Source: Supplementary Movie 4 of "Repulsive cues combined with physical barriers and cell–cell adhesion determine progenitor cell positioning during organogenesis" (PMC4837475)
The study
The authors use zebrafish primordial germ cells (PGCs), the cells that will become gametes, to ask what controls where progenitor cells are found after they reach the region where the gonad develops. They image live embryos and compare normal embryos with embryos missing particular tissues.

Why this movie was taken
To compare PGCs in control embryos with PGCs in embryos without endoderm, and so without a gut tube. PGCs are labelled with EGFP (green); the gut itself is not labelled. The file appears to show the conditions one after another, introduced by title cards: a control embryo, then one labelled sox32MO (morpholino knockdown of Sox32, which is needed for endoderm; the main text describes sox32 mutants at this point, but the frame label says morpholino). Epifluorescence, dorsal view, anterior up. Time 0 is 24.5 h post fertilization; a clock in hours and minutes is printed on the frames. The frame interval is not stated. Scale bar 100 µm.

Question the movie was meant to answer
How do PGCs behave, and where are they over time, in embryos with and without a gut?

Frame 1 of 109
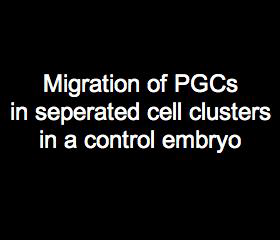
Zebrafish primordial germ cells are specified by maternally inherited germ plasm, far from the future gonad, and during the first day they crawl to it as single cells. From other work, they move by blebbing, with actomyosin contraction pushing out pressure-driven protrusions, and they steer up gradients of the chemokine Cxcl12a, which they sense through Cxcr4b. By about 24 h they have gathered in two groups, left and right of the midline, at the level of the anterior yolk extension. Between and near these groups the endoderm condenses into the gut tube, while lateral mesoderm, pronephric ducts and other midline tissues surround them.

Arrival leaves a problem: cells that remain motile must be kept in two bilateral groups until somatic gonad cells enclose them, although the guidance cues are reported to stop being expressed there at about the end of the first day (PMC8260996). Either the PGCs stop moving, or adhesion, repulsion by neighbouring tissues, leftover attractant or a physical barrier confines them. Removing endoderm by blocking Sox32 tests whether the gut contributes, perhaps as a barrier between the sides, though loss of a gut-derived signal could also alter PGC behaviour.

No cells are visible yet. The opening card announces the control embryo and describes PGC migration in separated clusters, so the authors consider these cells still motile after arrival; the coming frames must show whether they are, and whether any cross the midline.

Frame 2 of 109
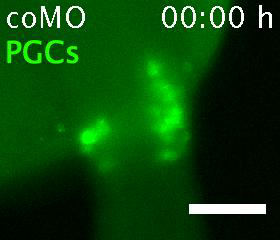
In the control embryo at 24.5 h, the PGCs have already completed their long-range migration and sit as two groups on either side of the midline, where the broad yolk narrows into its extension. The left group is small and compact. The right is larger, a string of crowded cells stretching about 130 µm along the body axis. Unequal numbers are expected from other work, because PGCs start in scattered clusters and each side recruits whichever cells come within reach of its attractant.

Between the groups lies a strip roughly 50 µm wide with no distinct PGCs. The gut is unlabelled here, but in companion recordings at this age, where it is labelled, it forms a tube about 35–40 µm wide between two PGC groups, so it would fill most of this strip. The strip is not centred on the yolk outline: it lies about 20 µm to its left, so this embryo is probably slightly rolled and the yolk is only a rough guide to the midline. The gap alone could still be left over from arrival at two separate lateral attractant sources. The dimmer cells may simply lie deeper, out of focus. One time point cannot show whether these cells still move.

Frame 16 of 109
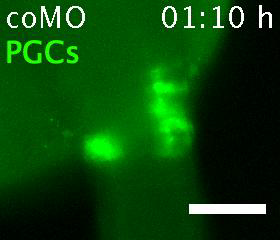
The control PGCs are still rearranging more than an hour after reaching the gonad region, yet neither group gives up its side. On the right, the most anterior cell closes up toward the others within about 25 minutes, shortening the string from roughly 130 to 115 µm, and cells then shift laterally at both ends. On the left, the extended pair and a dimmer cell behind it gather into one compact mass by about 35 minutes. That mass then broadens toward the midline, narrowing the gap to some 35–40 µm without any cell visibly crossing.

The two groups change differently, and the surrounding tissue drifts by only about 2 µm, so drift of the whole embryo cannot explain this. Continued motility, probably by blebbing, argues against simple arrest as what keeps the groups apart. Inward spread that stops short of the midline fits a gut barrier, but PGC–PGC adhesion could also compact each group, as could any attractant that persists.

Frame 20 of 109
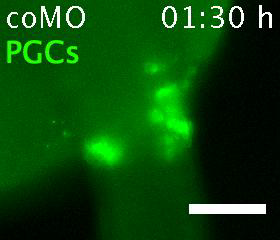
The right-hand PGCs loosen again, so the compaction seen earlier was a passing arrangement rather than a settling of the group. The most anterior cell parts from its nearest neighbour over 20 minutes: it moves slightly forward while the neighbour shifts back and laterally, so their spacing grows from about 20 to just over 30 µm. Farther back, a cell on the medial flank becomes distinct from about 01:25, though a change in focal depth could contribute to that. The left mass only reshapes, extending a little posteriorly and toward the midline.

Opposite movements of neighbouring cells, in tissue that is otherwise almost still, point to individual motility, probably blebbing. The separation weakens tight PGC–PGC adhesion as the main restraint. Even a cell freed from its neighbours stays on its own side during this interval, and none visibly crosses the midline. That fits a medial barrier better than cohesion, though an unseen lateral cue is not excluded; the endoderm-depleted embryo should help distinguish these.

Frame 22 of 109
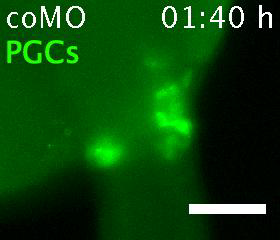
The control PGCs keep changing contacts within each group rather than spreading between sides. On the right, the medial-flank cell that had become distinct rejoins its lateral neighbour within five minutes, and the two still form one continuous band at 01:40. This looks like a short inward excursion followed by return, probably through blebbing and shifting cell contacts, although overlap in depth could make separate cells look joined. The left mass loses its oblique extension and rounds up, its bright core shortening by about a quarter, so its earlier reach toward the midline does not progress.

The separated anterior cell fades while shifting only about 5 µm forward, more likely because it moves out of focus than because it loses EGFP. The medial strip remains free of distinct PGCs. Turning back fits a gut barrier: in companion recordings with labelled gut, PGCs reach the tube and then change direction. Renewed adhesion to neighbours would also draw a stray cell back, whereas Cxcl12a is a weaker candidate because the guidance cues are reported to fade here by about this age (PMC8260996).

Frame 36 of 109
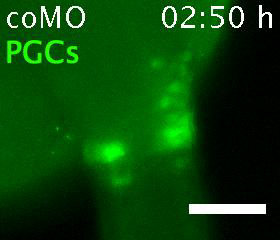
The control PGCs keep rearranging mainly along the body axis, without exchanging cells between sides. On the left, the rounded mass resolves by 02:05 into two bright bodies. The posterior one then draws away until their centres are nearly 40 µm apart at 02:50, roughly twice their initial spacing. Cells that were already present probably separated by blebbing motility; division is possible, but no division figure is resolved. Its later dimming probably reflects movement in depth.

On the right, the posterior cells condense into one mass by about 02:15, while the cells anterior to them become a looser trail. A faint cell also becomes visible behind the mass from about 02:35. The most anterior cell returns as a distinct spot, supporting the earlier reading that it had left focus rather than lost EGFP.

Clusters can therefore loosen while the medial gap stays about 40 µm wide, so tight cohesion alone is unlikely to keep the sides apart. Largely axial dispersal fits a gut wall of about that width, though repulsion by other flanking tissues, reported for tissues expressing lipid phosphate phosphatases (PMC8260996), could also channel cells along the axis.

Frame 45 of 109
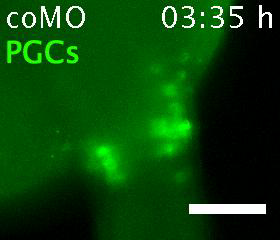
The control PGCs swap neighbours within each group, so the clusters stay fluid while each side keeps its cells. On the left, the compact mass lengthens along the body axis from about 03:05 and by 03:35 forms an oblique chain that reaches the dim posterior cell. That cell barely moves, so the others closed the gap. On the right, the condensed mass opens into a transverse band about 50 µm wide and leaves one cell distinct behind it. In the trail ahead, the rear cell of a pair moves laterally about 15 µm while the front one shifts slightly medially, reversing their order across the axis. A faint cell farther back moves steadily about 18 µm posteriorly.

These differing paths, in tissue that hardly drifts, point to individual motility, probably by blebbing. The right band spreads medially by up to about 12 µm, so movement is not purely axial, yet a gap of about 40 µm remains. Medial movement is evidently possible and stops at about the width expected of the gut, but with the gut unlabelled no cell is seen to meet it.

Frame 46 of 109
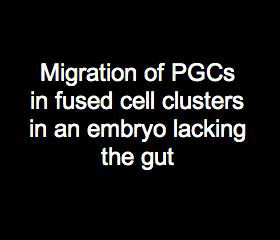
No PGCs are visible at this point: the control sequence ends at 03:35 with its two groups still apart, and a card introduces an embryo lacking the gut, where the authors describe PGCs migrating in fused clusters. From other work, Sox32 acts within endoderm precursors, and without it they fail to form endoderm, so no gut tube develops.

If the gut is a wall, PGCs in this embryo should enter the midline space while remaining as motile as the control cells. If lateral cues alone separate them, two groups should persist. Fusion by itself would not quite prove a wall, because endoderm also organises its neighbours. The expected side effect runs the other way, however: in sox32-deficient embryos the bilateral kidney and interrenal primordia fail to converge on the midline (PMC4967926), so lateral mesoderm is unlikely to carry PGCs inward. "Fused" may also mean that the groups have already merged when recording starts, so the most informative evidence will be individual cells crossing the midline.

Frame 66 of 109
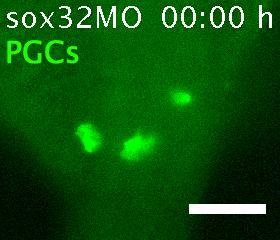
Without endoderm, the PGCs still reach the gonad region, so a gut is not needed for the long-range journey, and in other work it is Cxcl12a from non-endodermal tissue that guides them. At 24.5 h they form two compact masses at the level where the yolk narrows, plus a lone cell about 85 µm anterior and lateral to the right-hand mass. The groups are therefore not yet fused, contrary to one possibility I raised, so any merging can be watched directly.

The masses are only about 25 µm apart, roughly half the control's starting gap and narrower than the gut tube of 35–40 µm seen in companion recordings. That fits loss of a medial obstacle, though embryos vary. The right mass straddles the centre of the yolk outline, but in the control the same centre fell on the right group's inner edge, so the outline is good only to about 20 µm and cannot place the midline within this gap. Mesoderm drawn inward is a poor alternative, because bilateral mesodermal organs stay apart without endoderm (PMC4967926). A single time point shows neither motility nor crossing.

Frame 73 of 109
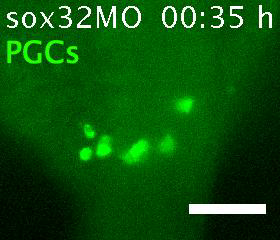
Without endoderm, the PGCs remain motile and keep exchanging contacts, so loss of the gut has not immobilised them. The left mass, ragged-edged at first, lengthens and then resolves between 00:15 and 00:25 into three bodies, two of them rounded and roughly one cell across. On the right, a dimmer cell at the lateral flank starts to pull away by 00:05 and is free by 00:25, its spacing from the main body growing to about 40 µm. Neighbours parting in different directions point to individual motility, probably blebbing, on top of a shared rightward drift of about 8 µm.

The gap narrows from about 25 to 15 µm, mostly within the first five minutes, when the facing edges each advance about 5 µm. That leaves about one cell diameter, closer than the control groups came and too narrow for a gut tube, as expected if a medial obstacle is missing. Yet one right-hand cell moves laterally, so not every cell is converging, and none has passed from one group to the other.

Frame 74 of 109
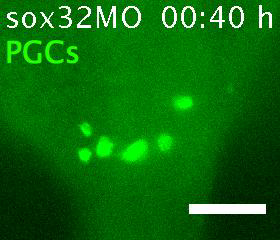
Without a gut, the PGCs shift only slightly in these five minutes and do not mix between sides. The left anterior cell moves about 4–5 µm laterally and forward, and the right lateral cell about 4 µm medially and forward, while the left medial body, the left posterior cell and the right main body move less than about 2 µm. Shared drift is only about 1 µm, so the larger shifts probably reflect individual blebbing motility. The lone cell also changes from rounded to elongated across the axis, as expected of a blebbing cell.

The right lateral cell stays about 40 µm from the main body, so its departure has paused without reversing. The whole field is about 30% brighter, which makes cells look fuller and the space between the groups look narrower than before; the gap is best read as still about one cell wide, with no visible bridge. Brighter cells likewise need not contain more EGFP. Nothing here yet shows whether the groups are being drawn together or only have room to approach.

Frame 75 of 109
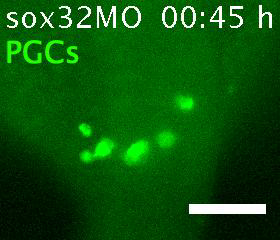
Without a gut, the left-hand PGCs renew contact with one another while the spacing between sides stays the same. The left posterior cell shifts about 3 µm toward the medial body, which tapers toward it, and a thin bridge now spans a space of roughly 6 µm. This is probably a protrusion or a fresh adhesive contact between cells that had parted, though blur between close neighbours could exaggerate it.

On the right, the lateral cell moves about 4 µm anteriorly and becomes blurred, probably changing depth, while the main body shifts only about 1 µm, no more than the surrounding tissue. The lone anterior cell rounds up, as expected when a bleb is withdrawn.

The gap is about 12–14 µm, as it was ten minutes earlier when the illumination was similar, with no cell passing between sides. The slight apparent pulling back of the facing edges coincides with the return to dimmer illumination, so it is not evidence that the PGCs turn away from the midline.

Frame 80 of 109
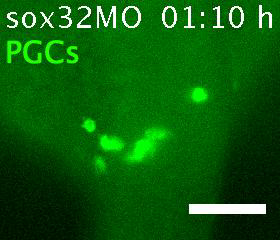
Without endoderm, the PGCs make and break contacts within each side faster than they approach the other. The right lateral cell ends its excursion: it moves back medially, elongating, and touches the main body by 01:05, its spacing falling from about 40 to roughly 30 µm. The left posterior cell briefly presses against the medial body, then parts from it by 00:55 and heads posteriorly and medially, so the bridge seen earlier was a short-lived contact. Its dimming probably reflects a change in depth. The lone anterior cell moves forward and laterally, away from the others.

The tissue drifts about 7 µm rightward, but that cannot explain such opposed paths; individual blebbing motility probably does. The left anterior cell also puts out thin lateral extensions around 01:00 and rounds up again.

The main bodies now lie only about 8–10 µm apart, slightly closer, and the right one extends a medial tail, but no cell passes from one group to the other. Return to neighbours without a gut suggests that adhesion, or some remaining attraction, also holds cells together.

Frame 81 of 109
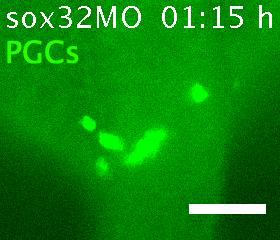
Without endoderm, the right-hand PGCs tighten the contact they had just re-formed: the returning lateral cell and the main body now make one continuous oblique mass about 70 µm long, and the notch between them has largely filled. Renewed adhesion could hold them together, although the much brighter background exaggerates the fusion and makes the lateral cell's apparent recovery unreliable as a sign of changed depth or EGFP content.

On the left, the posterior cell continues about 3–4 µm posteriorly and medially, while the anterior cell shifts about 3 µm the opposite way. The medial body tilts so that its inner end points posteriorly toward the right mass. These opposed movements again fit individual blebbing motility better than shared drift.

The sides remain no more than about 10 µm apart, without a visible bridge and with no cell passing between them. Contact has thus been restored within the right group, with no mixing between sides yet.

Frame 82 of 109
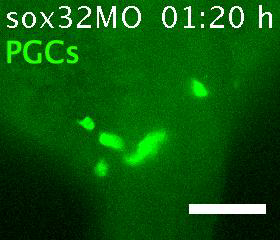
Without a gut, the PGCs keep probing in different directions while the joined right-hand cells hold together. Their mass stays continuous even though the background has dimmed, which supports real contact rather than blur. It looks slimmer and slightly S-shaped, partly because less haze surrounds it, with a thin tail curving toward the left group.

The left anterior cell sends a pointed extension about 4–5 µm laterally, probably a bleb or a trailing tether. The lone anterior cell lengthens and moves about 5 µm forward, away from the others, while the left posterior cell slips about 3 µm posteriorly, no longer medially. The left medial body barely moves, so shared drift cannot explain these paths.

The right tail's tip now lies about level, across the body axis, with the left body's inner tip, so the remaining space of roughly 10 µm runs mostly along that axis. No clear cell-free strip runs between the groups any longer, unlike in the control, as expected without a gut wall. No cell has yet passed from one group to the other.

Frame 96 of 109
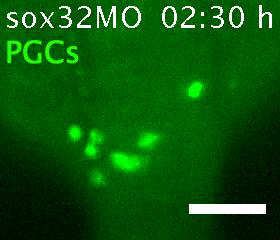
Without endoderm, the PGCs keep remodelling both groups. The oblique right mass thickens and becomes notched, and at about 01:40 it comes within roughly 5 µm of the left medial body, the closest approach so far. By 02:05 its medial tip is a separate one-cell body beside a larger lateral mass. By 02:25 the partition has shifted: the posterior, medial body is about two cells long and a smaller body stays anterior and lateral, their centres about 40 µm apart at 02:30. A second cell has probably moved across to the medial body, so the cohesion noted earlier was temporary. The left medial body resolves into two cells that re-stack along the body axis, more likely pre-existing cells parting by blebbing motility than a division. The general dimming at 02:20 is loss of focus.

The posterior body's leading edge advances about 17–19 µm leftward, of which roughly 5–8 µm is shared drift. Its centre now lies about 30 µm left of the yolk outline's centre, more than the outline's error of about 20 µm, so right-derived cells probably occupy the space where a gut would run or lie beyond it. That fits a missing barrier. The left cells also shift leftward, so the groups end some 15 µm apart, unfused.

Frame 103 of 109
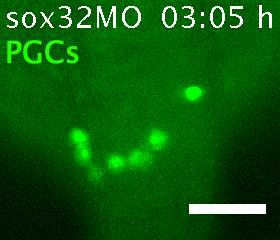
Without a gut, the PGCs spread into a loose arc bridging the two former groups, rather than fusing into a single mass. The posterior right body resolves into two cells by 02:45, and their centres move from about 15 to 30 µm apart by 03:05. Its earlier length suits two cells already in contact, so separation by blebbing motility is likelier than division, although refocusing after the blur at 02:40 helps reveal them. The right anterior cell moves laterally about 10 µm as the surrounding tissue drifts slightly the other way, so shared drift cannot explain its path.

On the left, the anterior cell and its medial neighbour join and then look like one body, probably overlapping in depth. A thin projection at 02:55 is soon lost.

Only about 7 µm now separates the dim left posterior cell from the nearest right-derived cell. That right-derived cell lies 40 µm or more left of the yolk outline's centre, well beyond the outline's error, whereas its partner is too close to that centre to place. At least one PGC from the right mass thus probably occupies or has passed the would-be gut corridor, consistent with a missing barrier.

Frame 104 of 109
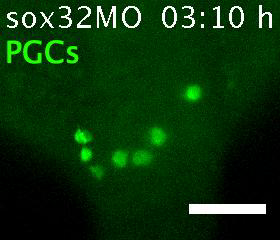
Without endoderm, the PGCs keep their loose arc across the would-be gut corridor, with small movements and no new exchange between sides. Most of the arc moves about 2–5 µm rightward together, while the surrounding tissue drifts about 3 µm the same way, so little of this is individual migration. The nearest right-derived cell additionally shifts about 4 µm forward, probably by its own blebbing, and its centre stays just over 30 µm from the dim left posterior cell. The lone anterior cell does not follow the drift and rounds up from its transverse shape, probably as a bleb is withdrawn.

The illumination has dropped by about half, so blurred edges shrink: the gaps that now look wider, both within the left pair and between the sides, are not evidence of cells parting. The anterior body shows a bright lateral and a dimmer medial part, which could be two overlapping cells or a single cell with a medial bleb.

The sides therefore stay close without fusing, so an open corridor does not make the PGCs merge at once.

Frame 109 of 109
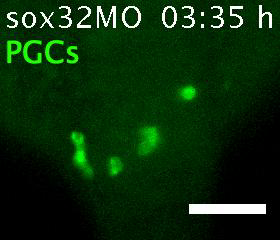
Without a gut, the PGCs regroup at both ends of the arc and leave one cell alone between them. The more lateral of the two separated right-derived cells touches its anterior neighbour by 03:15 and then shortens against it, forming a single body about 40 µm long. Its former partner moves about 10 µm posteriorly, widening the space between them from about 5 to 24 µm. On the left, the dim posterior cell joins the other two, making a continuous chain by 03:30. A shared leftward drift of about 5–7 µm carries all the cells, but opposite paths within the separated pair still indicate individual motility, probably blebbing.

The movie ends without full fusion: about 20 µm separates the intermediate cell from the chain. That intermediate cell came from the right mass and lies some 35–45 µm left of the yolk outline's centre, so it has probably entered or passed the space a gut would fill; the pair to its right lies near that centre. The control PGCs kept such a strip empty. Motility in both embryos makes arrest an unlikely explanation for separation and supports a gut barrier, as reported from other work (PMC8260996). With one embryo per condition, a rough midline and possible rolling of the embryo, this movie alone does not prove it.

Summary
Zebrafish PGCs reach the gonad region by about 24 h, guided in other work by Cxcl12a and probably moving by blebbing. Here they do not stop on arrival. In the control embryo, two groups lie on either side of a roughly 50 µm strip at 00:00. Over 03:35 h they compact, loosen and swap neighbours, while the surrounding tissue drifts by only about 2 µm. The left mass splits along the body axis by 02:50 and the right group forms a trail and a posterior mass, yet a gap of about 35–40 µm remains and no cell visibly crosses.

Without endoderm, PGCs still arrive and stay motile. Their groups start about 25 µm apart, narrow to about 15 µm within five minutes and approach to about 5 µm near 01:40. Right-hand cells join into one oblique mass around 01:15–01:20, divide again between 02:05 and 02:30, and spread into a loose arc by 03:05. At 03:35 one intermediate cell, derived from the right mass, lies about 20 µm from the left chain.

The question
The movie answers partly. PGCs are motile in both embryos, so arrest is an unlikely explanation for separate groups. With a gut, they keep to two sides (frames 2, 36 and 45), separated by a strip about as wide as the 35–40 µm gut tube in companion recordings. Without endoderm, the gap is too narrow for such a tube (frames 66, 73 and 82), and by 02:30 right-derived cells lie clearly left of the yolk outline's centre (frames 96, 103 and 109). This supports the gut as a barrier. Other work agrees: guidance cues are reported to cease at the target, and PGCs that touch the gut lose their front and move away (PMC8260996). Inward movement of mesoderm is an unlikely alternative, because bilateral kidney and interrenal tissue fails to converge without endoderm (PMC4967926).

However, the groups never fully merge here and no cell is seen moving from one group into the other. The midline is uncertain: in the control, the PGC-free strip itself lies about 20 µm left of the yolk outline's centre. There is one embryo per condition, and the gut is not labelled.

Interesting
Without endoderm, the gap fails to close partly because the left cells also move. Relative to background tissue texture, the leading right-hand cell shifts roughly 20 µm leftward over the recording, while the left anterior cell shifts about 10 µm the same way (frames 66–109). This could be random spreading into free space, a shared cue or slight rolling of the embryo, since the yolk outline moves differently from the texture. Confidence is low. Three-dimensional tracking with the notochord labelled as a midline marker would test it.

One anterior PGC in that embryo changes shape repeatedly but stays isolated throughout (frames 66–109). It may be trapped by tissue, repelled by its surroundings or simply out of reach of the others. The isolation is clear, but it is one cell. Imaging the surrounding tissue and its expression of lipid phosphate phosphatases, which repel PGCs in other work, could separate these ideas.

Control PGCs spread mainly along the body axis, whereas endoderm-depleted PGCs form a transverse arc (frames 36 and 109). Gut and mesoderm might together shape a longitudinal corridor. Confidence is low because starting arrangements differ. Three-dimensional tracking with both tissues labelled, in many embryos, would test it.

